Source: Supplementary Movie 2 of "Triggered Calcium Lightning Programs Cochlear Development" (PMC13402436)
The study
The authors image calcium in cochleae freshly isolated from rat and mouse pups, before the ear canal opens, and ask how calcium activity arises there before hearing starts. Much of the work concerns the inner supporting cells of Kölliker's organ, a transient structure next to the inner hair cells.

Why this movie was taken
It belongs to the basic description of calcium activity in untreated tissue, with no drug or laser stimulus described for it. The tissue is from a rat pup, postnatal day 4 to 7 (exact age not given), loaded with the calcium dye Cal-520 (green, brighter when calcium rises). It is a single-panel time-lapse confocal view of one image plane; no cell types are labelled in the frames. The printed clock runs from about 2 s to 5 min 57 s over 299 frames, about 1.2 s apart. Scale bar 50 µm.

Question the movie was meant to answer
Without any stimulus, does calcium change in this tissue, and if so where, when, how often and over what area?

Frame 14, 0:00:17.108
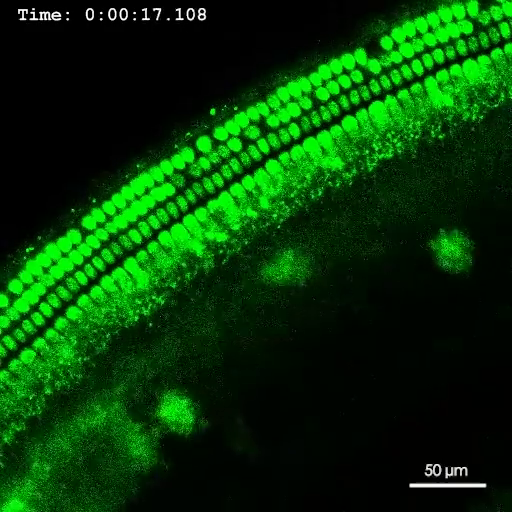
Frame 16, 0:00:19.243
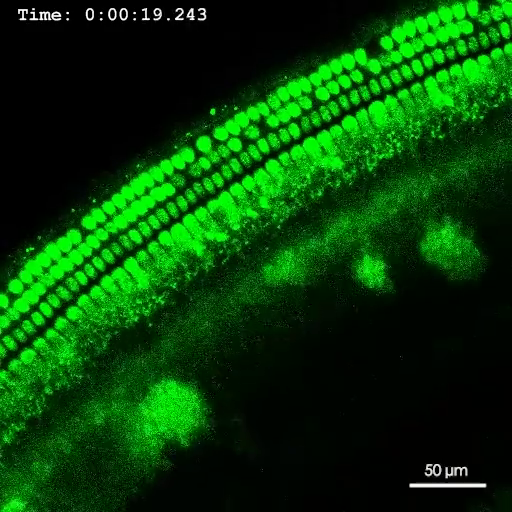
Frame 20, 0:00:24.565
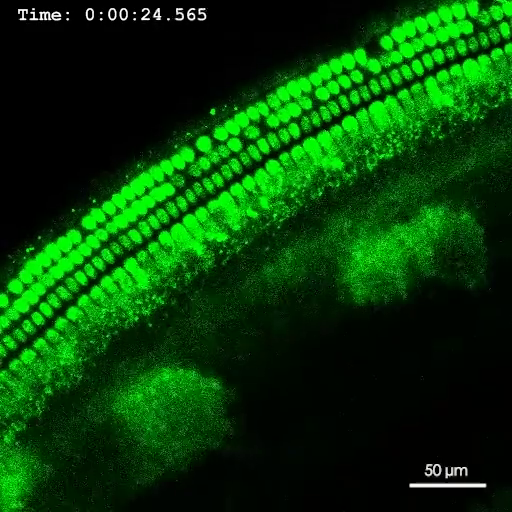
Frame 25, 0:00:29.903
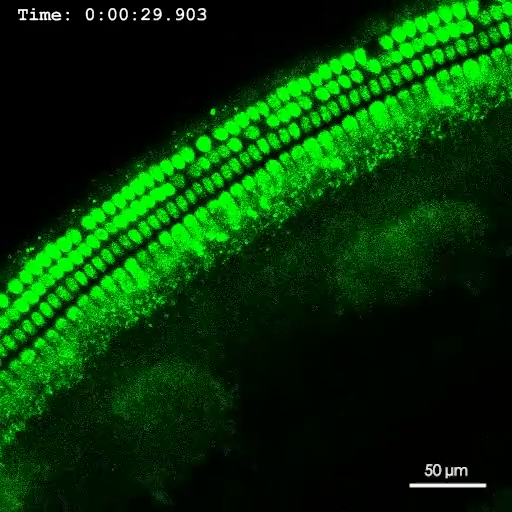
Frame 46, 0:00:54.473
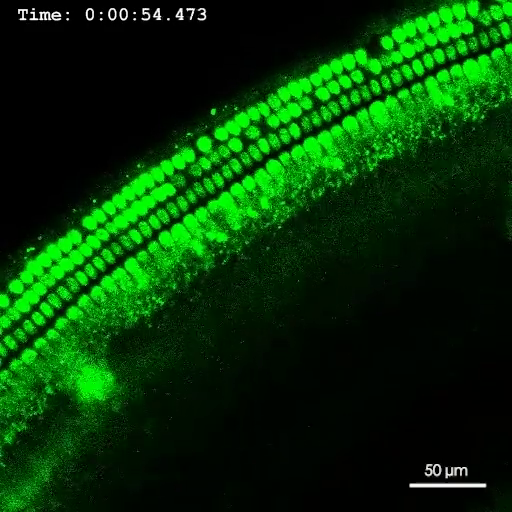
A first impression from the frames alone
A long stripe of Kölliker's organ brightens almost together over hundreds of micrometres. Seen: the stripe rises around 8.5-10.7 s, again over nearly 300 µm within two seconds near 18-19 s, near 213-224 s, and from 327.8 s, while hair cells stay sharp. The local fronts move at about 1-17 µm/s, far too slow to cover this. At 132.4 s (frame 111) it is raised beside a large disc with a dark wedge between, so it is not simply the disc's edge. Inference: a distinct, strongly coupled zone, a fast electrical or extracellular potassium signal, or out-of-plane cells. A further possibility is mechanical: established work shows inner supporting cells shrink during events through chloride efflux, so small tissue movement could bring a deeper layer into focus.

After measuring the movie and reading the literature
Fast calcium stripe is the paper's main discovery
In a newborn rat cochlea that cannot yet hear, a narrow strip of tissue next to the hair cells repeatedly lights up with calcium over 200 to 350 micrometres within about two seconds; this is real, but it is the same "calcium lightning" that the source paper discovered, measured and named.

What cannot be shown here comes first. This is one movie of one cochlea, at one frame per second and one depth. No calcium-insensitive channel, faster imaging or second plane exists for it, and the drug panels lose the starting wave as well as the stripe. Cell type, carrier and cause are therefore the paper's claims, untested by me.

The observation itself holds. Before hearing begins, supporting tissue of Kölliker's organ makes round, slowly growing calcium waves. Beside the hair cells a thin band does something else: it brightens lengthwise almost at once. Ten episodes reach 100 µm, six reach 200 µm and three reach 340-350 µm, while none of 56 quiet frames does. I keep seven as firm; the others are short or mixed with local discs, and one is not narrow. The band is about 20-27 µm wide, and tissue medial to it hardly rises in any of the ten. The corridor on its hair-cell side is dimmer but not silent. Where a direction is clear the signal travels at about 54-175 µm/s; in the longest episodes the whole length rises within about 1.5 s and direction is unresolved.

Simple artefacts fail. Tissue beside the stripe shifts no more than 0.04 µm in eight of eight windows, within noise; vertical movement of the dim cells themselves is not measured. None of seven bright discs outside the episodes lights the band beside it, so scattered light does not explain it. The reader's mechanical idea is unlikely; its distinct, strongly coupled zone fits best. Fibres below the plane are not excluded.

In the laser movie one of four panels clearly shows similar arms, judged by eye.

The source paper settles novelty. This stripe is its title result, "calcium lightning": parallel to the inner hair cells, 70.6 µm/s, 25 µm wide, 175 µm from its source, counted 151 times in 24 cochleae. Its authors report no focal drift and assign it to T-type channels, Ano1 and connexin 26. I read text, captions and supplement legends; figure images could not be opened. The nearest other paper opened found similar speed in vivo, but among inner hair cells (PMC11695946).

One loose end remains: the rise fades with distance in five of five episodes fitted, but frames 8-9 do not fade simply and display scaling forbids a conclusion. Whether the stripe triggers other waves is also open here: starts cluster around stripes, but my count is contaminated by stripe edges, and one wave began before the stripe reached it. The reader found something true; it was already the paper's discovery.

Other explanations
1. Movement or focus change: lateral shift at most 0.04 µm beside the stripe in 8 of 8 windows; no correlation with shift or sharpness; paper reports no focal drift in bright field. A purely vertical movement of the dim supporting cells themselves is not measured. About 3%.
2. Scattered or out-of-focus light from a disc: 0 of 7 bright stripe-level discs outside the stripe episodes (peaks 97-204, with a measurable free side) raise that side by more than 2.3 levels at 60-120 µm; medial discs of 60-120 leave at most 1 level in 3 of 4, and 3.9 in the fourth beside another disc. Three other discs had a side contaminated by neighbours or a stripe and were not counted. About 3%.
3. Ordinary slow wave: 260-340 µm in about 1.5 s rules it out for the long episodes; several near-synchronous starting points could shorten that distance. About 3%.
4. Free diffusion of potassium or ATP: too slow over 200-300 µm by estimate (inference); a relayed or electrical potassium effect stays open. About 10% as main carrier.
5. Fibres, glia or vessel running lengthwise below the plane: not excluded by one plane. About 10%.

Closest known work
Nearest: PMC13402436 itself (opened): same event, place, width and speed. Left as new: nothing established.
PMC11695946 (passages opened): mouse in vivo, 61 ± 38 µm/s lengthwise, but among inner hair cells, with supporting-cell waves at 22 ± 8 µm/s and no calcium rise in inner phalangeal cells.
PMC6077211 (passages opened): supporting-cell wave classes and hair-cell transients; no long stripe in what I read.
PMC8871368 (passages opened): Ano1/TMEM16A amplifies local transients into waves; no stripe in what I read.
Four searches returned no earlier supporting-cell stripe.

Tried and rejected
Movement: registration in two hair-cell windows and in the band beside the stripe, rejected for lateral shift. Sharpness falls up to 27% on the right at frames 179-182, where the outer-hair-cell region brightens 12%, and 3-7% in some other onsets against a three-frame SD of 3-4%; it rises in one episode, so no consistent focus change.
Scatter: rejected by 0 of 7 discs.
Stripe triggers waves: 17 starts within ±2.2 s of seven hand-picked episodes against 5.9 expected, p = 0.0035; 15 in the 4 s after (expected 5.5, p = 0.008) and 11 in the 4 s before (expected 5.4, p = 0.07). Counted starts include stripe margins and episodes were chosen by eye; not relied on.
Drug panels: uninformative.

